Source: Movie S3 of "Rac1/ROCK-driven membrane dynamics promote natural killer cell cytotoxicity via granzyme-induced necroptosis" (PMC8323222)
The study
The authors culture primary human NK cells from healthy blood donors, pre-activated with IL-2 for 3 days, with human epithelial target cell lines at three NK cells per target cell. They use live-cell reporters to ask how different targets respond to NK cells and what in the target affects this.

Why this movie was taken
To follow the target cell's actin cytoskeleton at higher spatial resolution, together with the NK cell's lytic granules, during their interaction. The targets are MCF7 breast cancer cells transiently expressing Utrophin-GFP, a reporter of F-actin (green). NK cells are stained with LysoBrite, a marker of acidic organelles used here to show lytic granules (red). No inhibitor is mentioned for this movie. Live confocal imaging, single panel, 18 frames about 1 min apart; the printed clock, apparently hours:minutes:seconds, runs from 1:13:14 to 1:30:17. No scale bar is visible in the frames supplied.

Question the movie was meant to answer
Does F-actin or the shape of an MCF7 cell change during interaction with an NK cell, and if so how, where and when relative to the position of the LysoBrite signal?

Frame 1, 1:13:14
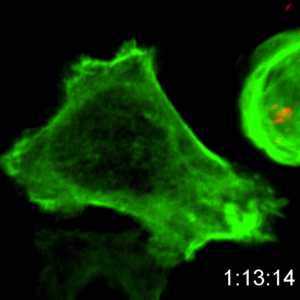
An NK cell kills by forming an immune synapse with its target, moving its lytic granules to the contact and releasing perforin and granzymes there. The target is not passive: its cortical actin sets membrane stiffness and the shape of the contact, and in other work on breast cancer lines, actin gathering on the target side of the synapse has been linked to resistance. Here Utrophin-GFP reports F-actin in the MCF7 cells only, so an NK cell shows itself only by its LysoBrite-stained granules and its outline is unseen.

The central MCF7 cell is spread and adherent. Taut actin bundles line its concave edges between attached corners, small ruffles fringe those corners, and F-actin is sparse over the middle, probably where the nucleus lies. One protrusion already holds a dense F-actin cluster, but no LysoBrite lies beside it, so it could be ordinary ruffling or an unseen contact.

The neighbouring MCF7 cell is rounded, with a thick actin cortex, and a LysoBrite cluster overlaps it. That could be an NK cell above, below or inside it, or dye in its own lysosomes. Rounding might reflect attack, mitosis or weak adhesion. A third, dim cell probably expresses little reporter.

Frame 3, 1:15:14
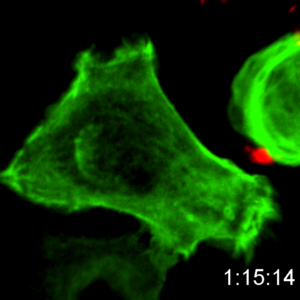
The LysoBrite cluster now behaves like the granules of a motile NK cell: over two minutes it crosses from over the rounded MCF7 cell to its rim and then into the gap facing the central cell. That makes the rounded cell's own lysosomes an unlikely source. The granules also look more compact, which could mean they are converging on the NK cell's microtubule-organizing centre, as happens after activation, or simply that they are better in focus. They stop about one cluster width from the central cell, so unlabelled NK membrane could already touch either target.

The central cell has begun to gather F-actin in a new crescent beside its nucleus, on the side away from the granules; it was absent a minute ago. This could be actin assembling on perinuclear membranes or a fold of the upper surface. Meanwhile the dense F-actin at the protrusion shrinks to a small patch and then a ring, while ruffles and spikes build at the tip. Such fast turnover, with no LysoBrite beside it, favours ordinary ruffling over a synapse. The rounded cell keeps its thick cortex and pushes out a thin, actin-poor flap, arguing against its collapse.

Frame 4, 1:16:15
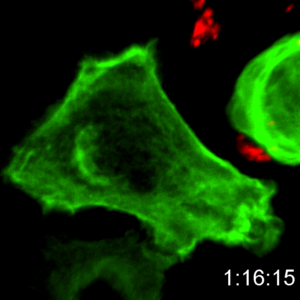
A second NK cell has probably arrived: a loose group of LysoBrite granules, only just entering the field a minute ago, now lies a short distance beyond the central cell's upper corner. Its granules are still spread out, as in a migrating NK cell that has not polarized toward a target. The first NK cell stays beside the rounded MCF7 cell, but its granules now spread along that cell's rim, so the earlier compaction was not lasting convergence. Staying there suggests adhesion to the rounded cell, whose cortex shows no new local F-actin build-up.

The central cell strengthens the F-actin crescent beside its nucleus, so that build-up is sustained over at least a minute while both granule groups remain outside its outline. It also remodels its ends: at the protrusion, spikes give way to dense F-actin at the base of rounded, thin-rimmed bulges, either folding ruffles or blebs pushed out by cortical pressure. The upper ruffles withdraw into a tight bundle between the corners, probably by myosin contraction. All this may be baseline activity, though unlabelled NK membrane could already be touching.

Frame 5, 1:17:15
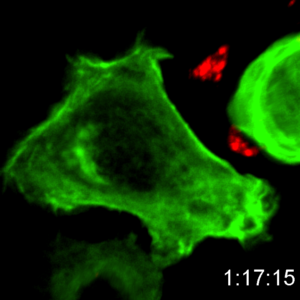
The second NK cell has crawled into the gap between the two MCF7 cells: its granule cluster has moved about its own length in a minute and now lies beside the central cell's upper corner. The granules stay loosely spread, tapering toward that cell, which fits migration or a first probing contact rather than granules converged at a synapse.

The central cell's corner now sends out a pointed F-actin projection toward the granules, and the edge bundle just below it brightens. Unseen NK membrane could be touching or pulling there. However, spikes also grow away from the NK cell and the far upper corner ruffles again as the bundle between them thins, so renewed ruffling after contraction explains this equally well.

At the protrusion, the rounded bulges have been replaced by dense F-actin around dark hollows, either retracting blebs or ruffles folding into cups, still without LysoBrite beside them. The first NK cell's granules shift slightly along the rounded cell toward its flap, without a clear local F-actin response.

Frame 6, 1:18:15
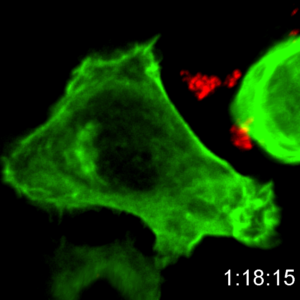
The second NK cell moves deeper into the gap and has probably met one or both MCF7 cells, but has not visibly committed to either. Most of its LysoBrite granules form a loose cluster in mid-gap, with a few trailing toward the central cell's corner and a separate group near the rounded cell. The latter could be stretched-out granules or belong to another NK cell. Neither arrangement shows convergence at a synapse.

The central cell has pulled back its pointed projection and now holds a small, dense F-actin knot at that corner, on the side facing the granules, beside a faint bulge. This is the best candidate so far for a target-side response, since unseen NK membrane could span the remaining distance. A collapsing ruffle would look similar, and the protrusion is still folding its F-actin into cups without LysoBrite beside it.

The first NK cell's granules now partly overlap the rounded cell's rim, consistent with closer contact or crawling over it; its cortex stays thick.

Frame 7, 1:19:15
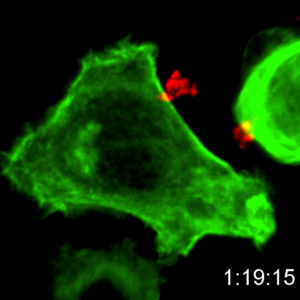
The second NK cell has now turned to the central MCF7 cell. Its LysoBrite granules have crossed the remaining gap within a minute, and the leading few overlap that cell's edge just below the upper corner. Most granules still trail behind in a loose fan, so this looks like first contact, before any full convergence at a synapse. The overlap probably means that the NK cell has pushed slightly over or under the edge.

The central cell shows no clear F-actin build-up there yet: the edge bundle stays thin and unindented. The corner knot has dissolved into ruffles, which weakens my earlier suggestion that it was a target response. The protrusion's cups have collapsed into a dense F-actin mass, still without LysoBrite nearby.

The rounded cell pushes out a thin-rimmed, actin-poor bulge, probably a bleb, away from the first NK cell's granules. Those granules now overlap its rim more, but its cortex remains thick. The separate granule group beside it has gone, having merged with the second NK cell's cluster or left focus.

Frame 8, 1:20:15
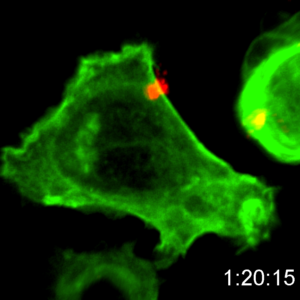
The second NK cell now looks engaged with the central MCF7 cell. In one minute its loose fan of LysoBrite granules has drawn into a compact cluster straddling that cell's edge, with only a few granules trailing. This fits dynein-driven convergence on the microtubule-organizing centre and its movement toward a forming synapse. However, an NK cell simply crawling over or under the edge would also carry its granules inward, and the overlap does not prove that they are inside the target.

The central cell's edge bundle still runs thin and nearly straight past the cluster, so granules have gathered here before any clear F-actin build-up. Its brightest F-actin stays at the protrusion, where the dense mass reopens into a ring with spikes, and at a newly brightened lower corner, both away from LysoBrite.

The first NK cell's granules also compact as they move fully over the rounded cell's cortex, which stays thick while its thin-rimmed bulge enlarges.

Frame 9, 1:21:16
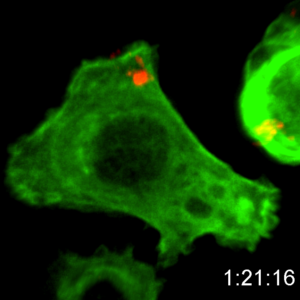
The central MCF7 cell abruptly begins to reorganize its F-actin. Within a minute its edge bundles and corner ruffles weaken on all sides, including edges far from LysoBrite, while F-actin rises around the nucleus and the crescent there becomes more diffuse. A focus shift is an unlikely sole cause, because neither the dim third cell nor the rounded cell's edge loses sharpness. The change comes two minutes after granules first overlapped the edge and one minute after they compacted, so it could be a response to the NK cell, but the order alone does not prove this. The protrusion keeps the cell's densest F-actin and is still ruffling.

The second NK cell has probably moved over or under the upper corner, because its main LysoBrite cluster now lies wholly within the target's outline. The cluster stays compact but has shifted about its own width toward the upper edge, and two dim granules lie just beyond it. This suggests a straddling, crawling NK cell rather than a fixed synapse; entry remains unproven. No distinct F-actin gathers around the cluster.

The first NK cell's granules loosen again, so their compaction was also brief; the rounded cell's cortex remains thick.

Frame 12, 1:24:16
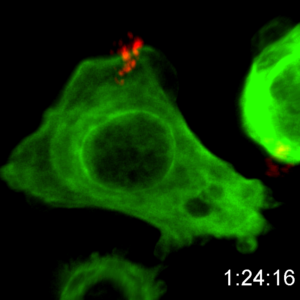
The central MCF7 cell completes a cell-wide F-actin reorganization, possibly in response to the second NK cell. The perinuclear signal closes into a continuous ring by 1:23:16 and then levels off, while the corner ruffles smooth out. The protrusion's F-actin first brightens at 1:22:16 and disperses over the next two minutes. In MCF-7 and other cells, calcium influx, including through laser-made membrane damage, drives a shift from cortex to perinuclear membranes through the formin INF2 (PMC5140269). Perforin could therefore be the trigger, but neither calcium nor perforin is reported here. That reset peaks within about a minute, whereas this ring takes two to three, so calcium may be rising gradually or another process may be acting.

A faint bleb then appears beside the granule-contacted corner and a small round one at the distant protrusion, suggesting a weakened cortex, though the cell remains spread. Its texture now changes much less from minute to minute.

The NK granules loosen into a chain across the upper edge, without clear local F-actin build-up; their movement outward favours a straddling NK cell over entry. The first NK cell's granules slide along the rounded cell, some passing beyond its still-thick cortex.

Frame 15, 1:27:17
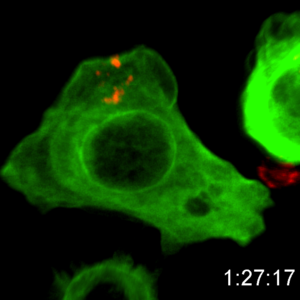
The central MCF7 cell holds its reorganized state: the perinuclear F-actin ring persists for three more minutes without clear further brightening. In other cells a single calcium pulse usually gives a ring that fades within minutes, so calcium may have stayed high, or actin turnover has slowed. The near-static outline and shrinking spikes at the protrusion, once the busiest site, fit either.

The cell can still build cortex, however. F-actin now lines the previously faint bleb beside the corner, which stays expanded, while the protrusion's small round bleb has retracted. The cell remains spread, so death is not shown.

The second NK cell's granules move wholly within the target's outline, gather briefly, then stretch toward the nucleus and split into groups, one at the upper edge. This reversal weakens my argument from outward movement against entry, but crawling over or under the target remains possible. No F-actin cup or local build-up surrounds them.

The first NK cell's granules leave the rounded cell's cortex and form a hollow ring, probably around the NK nucleus, near the central cell's protrusion.

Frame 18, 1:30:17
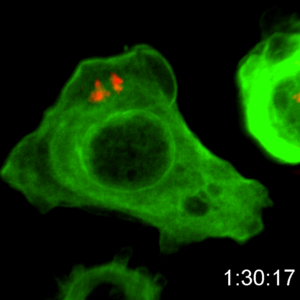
The central MCF7 cell stays locked in its altered state: its perinuclear F-actin ring persists about seven minutes after closing, and its spread outline barely changes. In MCF-7 cells a calcium-triggered ring reverts in under five minutes (PMC5140269), so calcium may have stayed high, or actin turnover has stalled, as failing energy supply could also cause. The bleb beside the corner keeps its F-actin rim without retracting, so cortex has reassembled there, but myosin contraction is probably too weak to pull it back. Meanwhile the rounded cell inflates a new bulge and fills it with F-actin, and the third cell, with no LysoBrite near it, keeps retracting and moving its spikes. The central cell's quietness is therefore probably its own response. Death is still not shown.

The second NK cell's granules leave the upper edge, pass through a chain and gather into two compact clusters between that edge and the nucleus. Staying within the outline is compatible with entry or with crawling over or under. No F-actin cup surrounds them.

The first NK cell slides out of the field; its granules came almost to the protrusion but never overlapped it. New LysoBrite signal over the rounded cell's interior could be another NK cell or the target's own lysosomes.

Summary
An NK cell kills by delivering lytic granules to a contact, while the target's actin governs its shape and perhaps its vulnerability. The spread MCF7 cell starts out active: its corners ruffle and its protrusion builds and dissolves dense F-actin, mostly without LysoBrite nearby, and by 1:15:14 an F-actin crescent appears beside its nucleus. The second NK cell enters the gap by 1:17:15, its granules reach the target's edge at 1:19:15, and they compact there by 1:20:15, consistent with polarization. The cluster lies inside the target's outline at 1:21:16.

At 1:21:16 the target begins to change as a whole: edge bundles and ruffles weaken, and a continuous perinuclear F-actin ring closes by 1:23:16. Blebs are evident by 1:24:16. Calcium entering through perforin pores could explain this, but neither is reported. The ring lasts to 1:30:17 while one bleb gains an F-actin rim and stays expanded. The cell remains spread, so death is not shown. The rounded neighbour keeps its thick cortex despite at least thirteen minutes with the first NK cell's granules over or beside it.

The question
The movie answers this partly. Target F-actin clearly changes: it loses cortical ruffles and gains a perinuclear ring between 1:20:15 and 1:23:16, two to four minutes after granules reach the edge (1:19:15). Shape changes less, with blebs beside the contacted corner and at the protrusion. The edge facing the NK cell brightens briefly around 1:18:15, before overlap, but corners elsewhere fluctuate as much, so I see no distinct F-actin build-up at the granules.

Cause is not established. The juxtanuclear crescent precedes visible contact by about four minutes, although the first NK cell's granules were then only about a cluster width away and its membrane is unseen. The dim third cell, with no LysoBrite near it, keeps moving and retracting, which argues against a general imaging effect. But it already has a bright perinuclear band at the start, so it is only a partial control. Nor can the movie settle whether the NK cell enters, overlies or underlies the target.

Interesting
First, the perinuclear F-actin ring takes two to three minutes to form and persists about seven. In MCF-7 cells a calcium-triggered reset peaks within a minute and reverts in under five (PMC5140269). This could mean sustained calcium, or actin turnover stalled by early injury. The ring is convincing; its trigger is uncertain. Calcium imaging with INF2-depleted targets and perforin-deficient NK cells would test this.

Second, the corner bleb is faint at 1:24:16, then gains F-actin within about two minutes but does not retract. In this study's granzyme-reporter movie, another MCF7 cell also blebs both beside the NK cell and at a separate ruffling edge, but its reporter signal then fades within minutes. Here mean Utrophin-GFP signal hardly falls, which could mean milder injury or simply that the probe stays bound to F-actin. A myosin light chain reporter and a membrane-integrity dye would help.

Third, the rounded cell keeps remodelling despite prolonged proximity to granules. Its thick cortex might resist perforin, or that NK cell never degranulated. This is speculative, and its saturated actin signal could hide a ring. Pairing a degranulation reporter with targets whose cortical tension is altered would separate these.

